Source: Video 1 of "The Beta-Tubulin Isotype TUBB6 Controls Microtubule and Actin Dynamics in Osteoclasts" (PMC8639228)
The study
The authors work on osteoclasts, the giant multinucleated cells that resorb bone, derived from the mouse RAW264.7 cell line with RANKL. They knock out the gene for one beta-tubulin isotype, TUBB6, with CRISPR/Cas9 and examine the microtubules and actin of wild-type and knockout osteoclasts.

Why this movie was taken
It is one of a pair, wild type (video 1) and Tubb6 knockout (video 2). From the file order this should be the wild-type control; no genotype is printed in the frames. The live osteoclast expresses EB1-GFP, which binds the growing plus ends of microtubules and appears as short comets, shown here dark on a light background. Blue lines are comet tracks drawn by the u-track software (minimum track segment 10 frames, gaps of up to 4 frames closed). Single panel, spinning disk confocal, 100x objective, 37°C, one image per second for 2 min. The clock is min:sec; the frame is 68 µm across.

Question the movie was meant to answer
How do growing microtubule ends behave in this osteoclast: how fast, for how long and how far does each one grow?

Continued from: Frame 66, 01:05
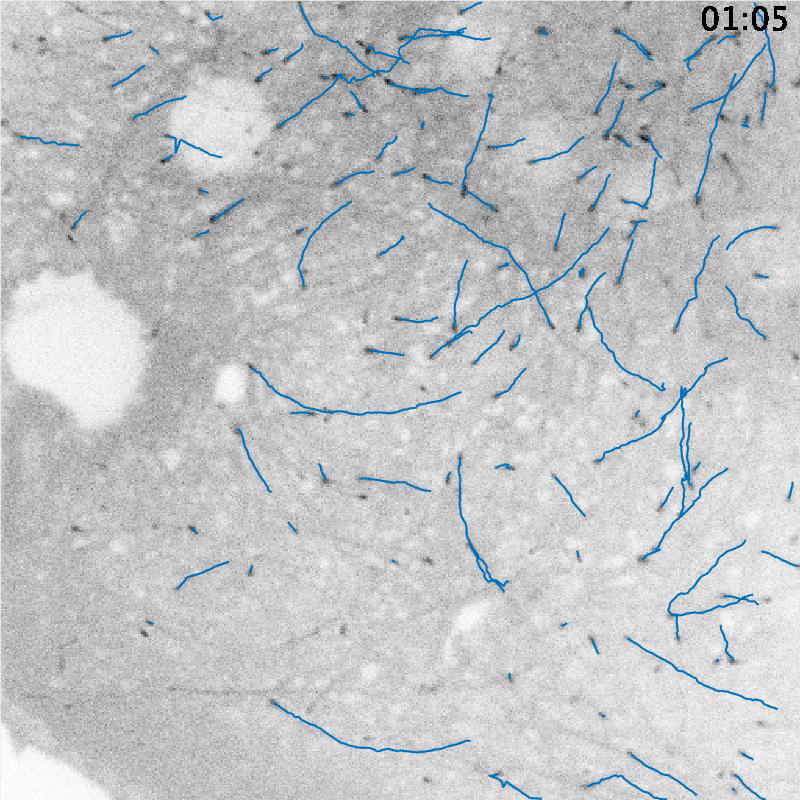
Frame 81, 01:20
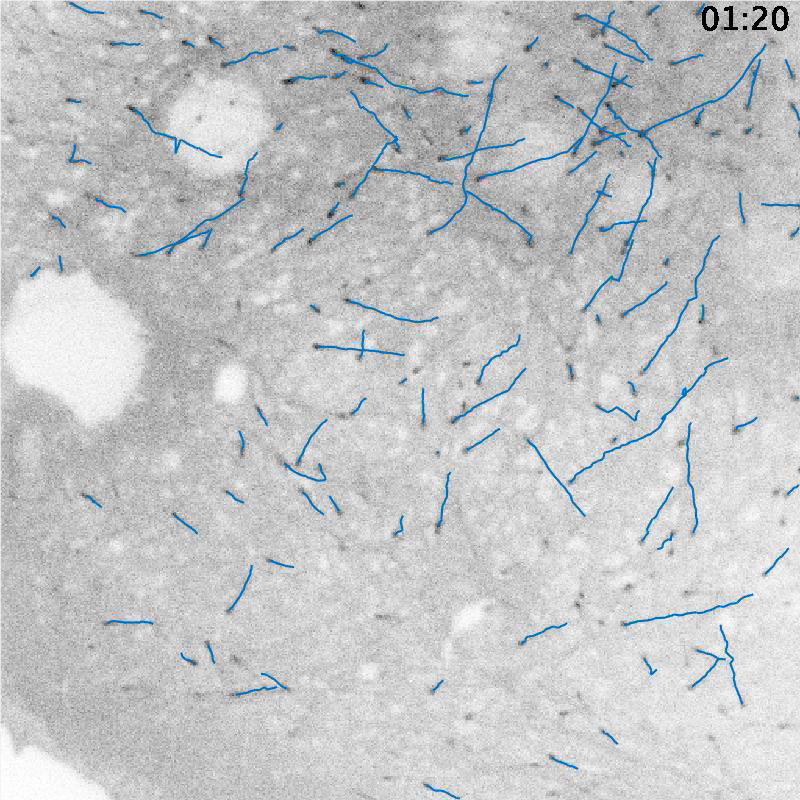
Plus ends keep polymerising at about 0.2-0.3 µm/s, while the longest runs end one by one. The 18 µm central run ends within about 3 s of 01:05. Another long microtubule gains about 3 µm by 01:15, reaching about 18 µm after a full minute of growth, then loses its track where a second end had converged on it at about 01:10. EB1 remains there at 01:20, at the meeting of two faint lattices, so growth may continue along a shared path.

In the upper-central cytoplasm, three ends grow 4-4.5 µm away from a common crossing in different directions, confirming locally mixed polarity.

On the left-central arc the follower's track vanishes first, supporting two separate runs. The leader keeps growing past the small vacuole-like space, skirting its edge and adding about 2 µm by 01:12. It slows there, loses its track at about 01:15, and still shows weak EB1 for a few seconds, so this organelle deflected the microtubule at most and did not stop it.

The lower arc reaches the straight shaft, then loses its track by 01:10, leaving joining or stopping unresolved. A newer end later grows about 3 µm along that shaft, which probably still guides growth.

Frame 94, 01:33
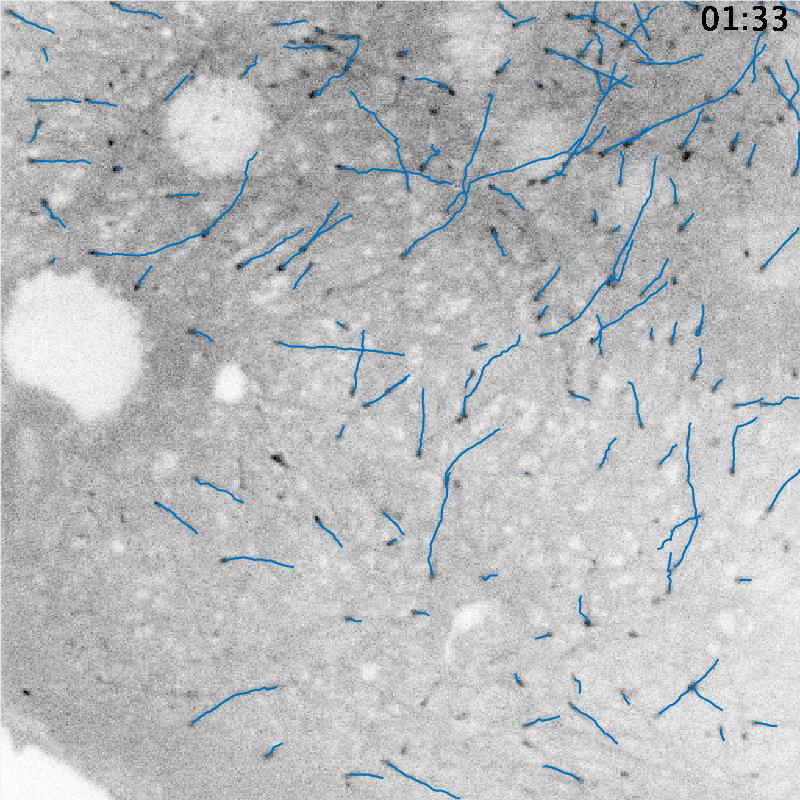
Plus ends keep growing at about 0.2-0.35 µm/s, and growth now shows both joining and leaving of shared paths. In the upper-central cytoplasm, one end reaches a crossing, bends and continues alongside an established microtubule's path, probably guided by the older lattice, while that path's leading end adds about 3 µm. Beside the upper pale organelle, two ends advance in file along one arc, the follower slightly faster (about 4.7 against 3.8 µm).

The newer end described earlier as guided by the long straight shaft instead veers away, so that guidance was at most brief.

Lifetimes still vary at crossings. Two central ends cross and each adds about 3 µm. By contrast, a run of about 17 µm ends by 01:24 near another path, and a 13-14 µm run stalls where a new track begins. Catastrophe, pausing or a switch between tracks are all possible. One upper-right run, now about 17 µm, is still lengthening.

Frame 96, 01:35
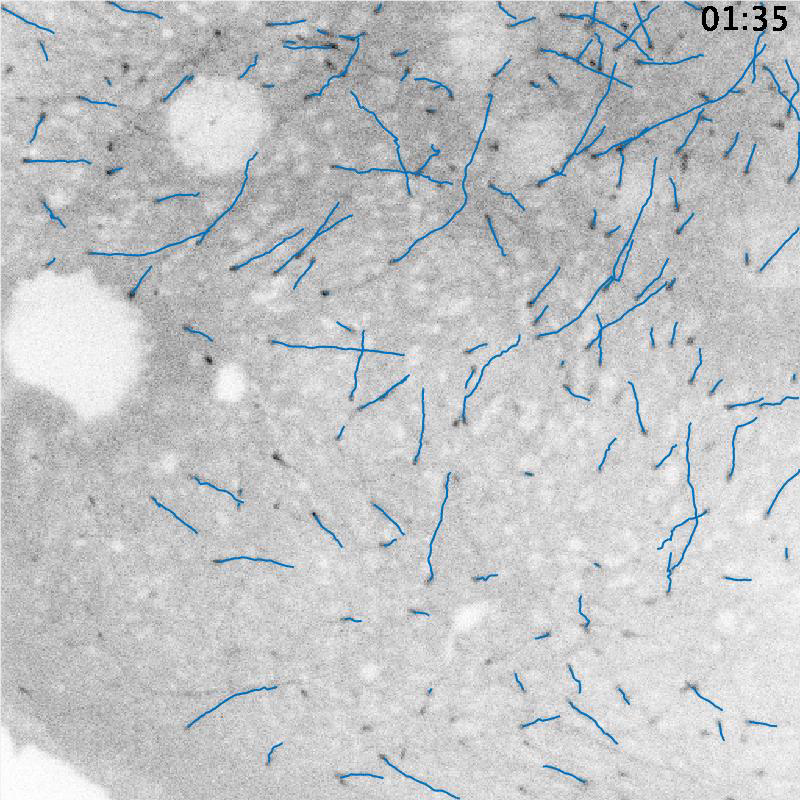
Microtubule growth holds its established pace, with clear comets mostly advancing 0.3-0.7 µm in 2 s, but several runs end. The upper-central end that had bent alongside an older path loses its track within a second, after roughly 15 µm in all, while that path's leading end adds about 1 µm. Following an established route therefore does not secure continued growth.

Beside the upper pale organelle, the leader of the two ends in file almost stalls, while the follower adds nearly 1 µm but veers off the shared arc. Guidance there was again only partial, as on the long straight shaft.

In the centre, the upper part of a long track disappears while the lower part keeps its end, so that apparent 15 µm run was two runs end to end. Near the small vacuole-like space, a faint EB1 focus strengthens over 2 s, probably a newly growing or rescued end, or one entering focus. The upper-right long run continues.

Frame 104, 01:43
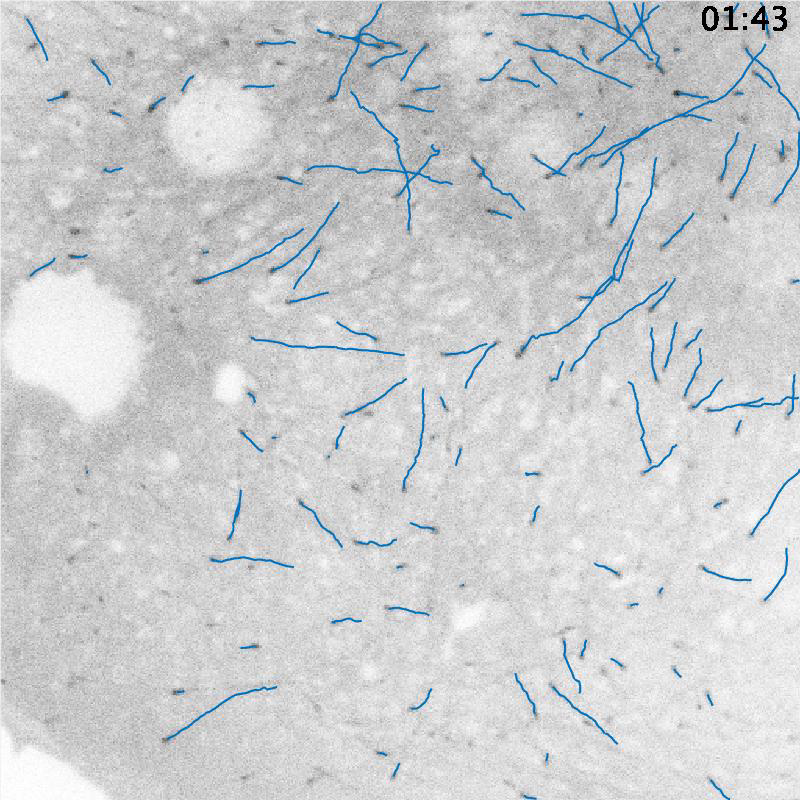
Plus ends keep growing at about 0.2-0.35 µm/s while several long runs end. The end leading the upper-central path gains about 1 µm, then loses its track around 01:41 after roughly 17 µm. Beside the upper pale organelle, both ends on the shared arc lose their tracks by 01:38, the stalled leader included, so leaving the arc did not prolong the follower's growth. The upper-right run slows to little more than 1 µm in 8 s.

In the right-central cytoplasm, the longest displayed path reaches about 21 µm, its end gaining some 2.4 µm. It is not one growth run: one end grew along its first half until about 01:31, while a second end, started midway at about 01:07, built the rest, each covering roughly 10-11 µm. Two microtubules have thus grown end to end along one route. Another end appears to leave this path sideways near 01:42.

Just ahead, one microtubule grows about 2.6 µm up a route along which its neighbour had grown downward. These microtubules are therefore locally antiparallel and would not give motors one consistent direction. Comets look fainter at 01:43, but so does the cytosol, so this does not show weaker EB1 binding.

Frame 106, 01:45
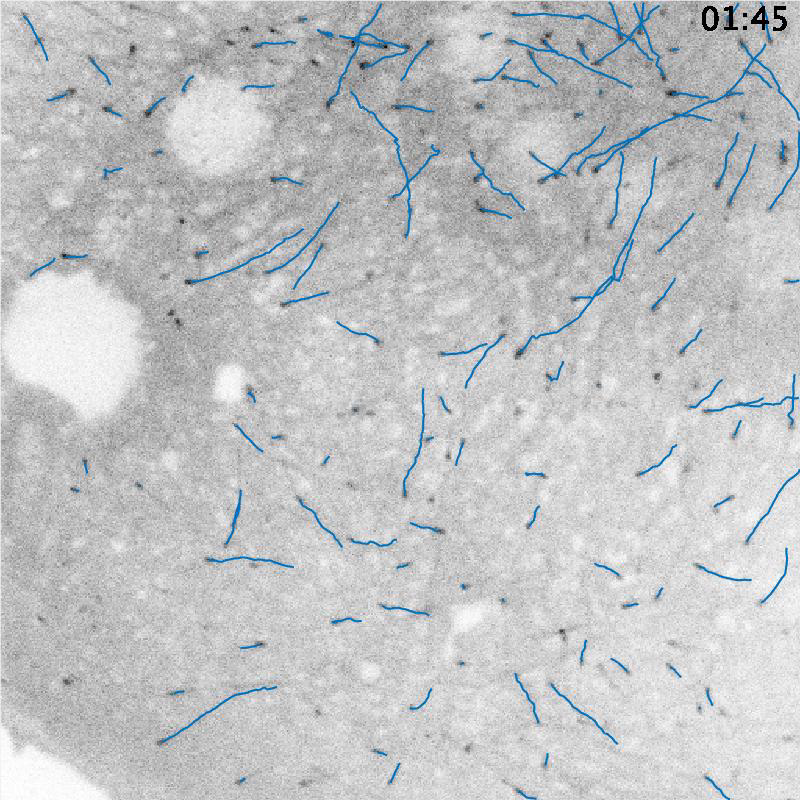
Most plus ends keep growing at the established pace, with followable comets advancing about 0.4-0.9 µm in 2 s, but about ten tracked runs end by 01:44, including one of roughly 13 µm in the centre and a cluster in the right-central cytoplasm. A synchronous catastrophe is unlikely: neighbouring ends continue, EB1 remains where one of the clustered runs ended, and fainter overall signal at 01:43 probably cost some detections. Some measured lifetimes may therefore be too short.

The end of the 21 µm path barely advances yet keeps a strong EB1 focus, suggesting a brief pause before the cap is lost, or overlap with another end. The neighbouring antiparallel end gains about 0.7 µm, so opposite polarity does not block growth.

Between the large empty area and the small vacuole-like space, two adjacent EB1 foci appear at 01:44 and hardly move. They could be newly nucleated or rescued ends, or ends entering focus, but growth is not yet shown.

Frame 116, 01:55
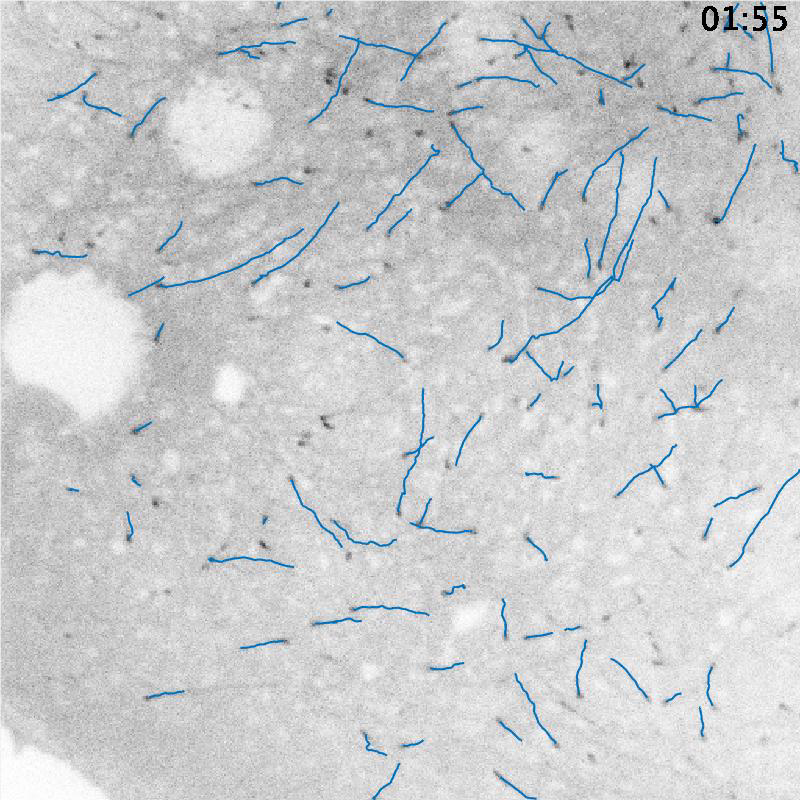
Plus ends keep growing at about 0.2-0.3 µm/s. The end that seemed to leave the 21 µm path sideways gains about 3 µm on its own route, confirming divergence, while the end on that path itself creeps about 1 µm in 10 s and keeps strong EB1. It has therefore slowed rather than entered catastrophe, unless overlapping ends hide a switch.

In the upper-central cytoplasm, a new end grows about 4 µm from beside another microtubule's path at a steep angle. Branching nucleation or a crossing microtubule could explain it. Left of centre below the small vacuole-like space, a follower bends and runs parallel to its leader, probably along a shared guide.

The upper-right long run loses its track by 01:52, and an 11 µm lower-left run by 01:48. Of the two stationary foci, at least one probably grew, as a short track now heads toward the large empty area.

Many comets now lack tracks; some probably started too late to reach the 10-frame minimum before recording ends.

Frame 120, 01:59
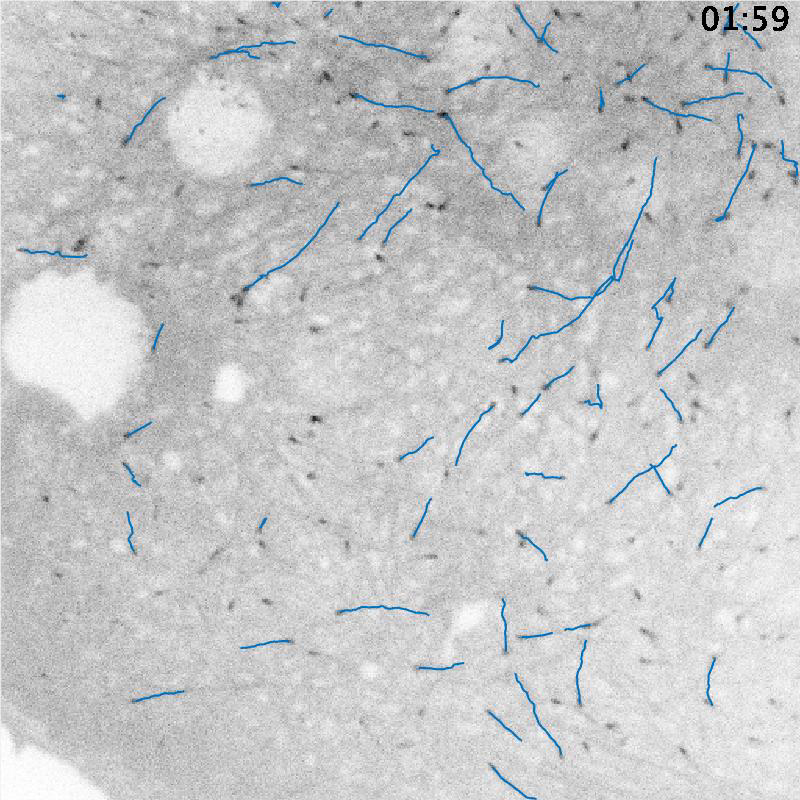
Microtubules are still growing at their established rate as the recording ends: followable plus ends mostly advance 0.7-1.3 µm in 4 s (roughly 0.2-0.3 µm/s). Fewer tracks remain, but untracked EB1 comets are abundant throughout the cytoplasm. The decline therefore probably reflects new runs too short for the 10-frame minimum, not failing polymerisation.

Near the large empty area, an arc of about 14 µm gains nearly 1 µm, then loses its track 2-3 µm short of the margin, while another end grows almost 1 µm along that margin. Proximity alone again does not decide whether growth stops. In the upper-central cytoplasm, one end grows onto its neighbour's starting point, consistent with a shared route.

Overall, growth rates stay fairly uniform, whereas apparent run lengths range from a few micrometres to about 17-18 µm, suggesting that stopping varies most. Runs cut by the recording's limits and tracking errors blur those lengths and durations.

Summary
The osteoclast keeps a dense microtubule network in continual turnover. Each EB1-GFP comet marks a plus end adding GTP-tubulin. The comet disappears when that end pauses, begins to shrink or leaves focus, and new comets arise by nucleation, rescue or entry into focus. Growth was already widespread at 00:00 and kept a similar pace to 01:59, mostly 0.15-0.35 µm/s, while individual ends came and went.

Some runs were long. One straight run in the lower cytoplasm reached nearly 16 µm before ending around 01:00, and a central run reached about 18 µm before ending near 01:08; both were already growing at 00:00. Ends crossed other microtubules without necessarily stopping (00:39, 01:04), skirted a small vacuole-like space (01:05-01:15), sometimes followed one another along shared paths (00:39, 01:33), and locally grew in opposite directions (00:20, 01:43). They stopped both near the large empty area and far from it. Within about 2 µm of the empty margins, tracked growth stopped more often than it began (about 15 stops to 4 starts), yet one end grew 4-5 µm beside that margin (00:31-00:44), so the edge may favour stopping without forcing it. The fall in track number at the end probably reflects the 10-frame minimum, since untracked comets remained abundant.

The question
The movie answers this partly. Speed is clearest: ends grow at a median of about 0.25 µm/s, or 15 µm/min, with little change over the two minutes. Among comets followed for at least 8 frames that both start and end within the recording, growth typically lasts 11-24 s (median 16 s) and covers 2.3-5.7 µm (median 3.5 µm). The longest runs last about 60 s or slightly more and reach roughly 15-18 µm. The displayed 21 µm path is two runs joined on one route. Speed varies much less between ends than lifetime does, so how far an end grows is set mainly by when it stops.

Durations and lengths are less secure because short growth is excluded, tracks can merge or break where ends meet (00:45, 01:35), comet signal fluctuates between frames (00:40, 01:43), and recording truncates runs. Comparison with the knockout, and so TUBB6's role, lies outside this movie.

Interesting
First, most ends share a leftward or obliquely downward heading, broadly toward the empty margins. No point within the field explains the directions better than one common heading, and growth does not radiate from the pale, probable nuclei. RAW264.7-derived osteoclasts are known to nucleate microtubules from both centrosomes and the nuclear envelope [PMC12863296], so the sources may lie outside the field, or local ends may be aligned after nucleation. I am confident of the bias but not of its source. Nocodazole washout with labelled pericentrin, gamma-tubulin and nuclei would locate nucleation.

Second, ends reuse paths, then sometimes veer off (01:33-01:35). Older microtubules or actin may guide growth weakly. I am fairly sure paths are shared, less sure of guidance. Imaging EB1 with a lattice label and an actin label, then cutting a guide by laser, would test it.

Third, one right-central end slowed to about 1 µm in 10 s yet kept strong EB1 (01:45-01:55). It may carry a stabilised cap or meet resistance, but overlapping ends could mimic this, so confidence is low. Faster imaging with labelled tubulin and CLASP would distinguish these.

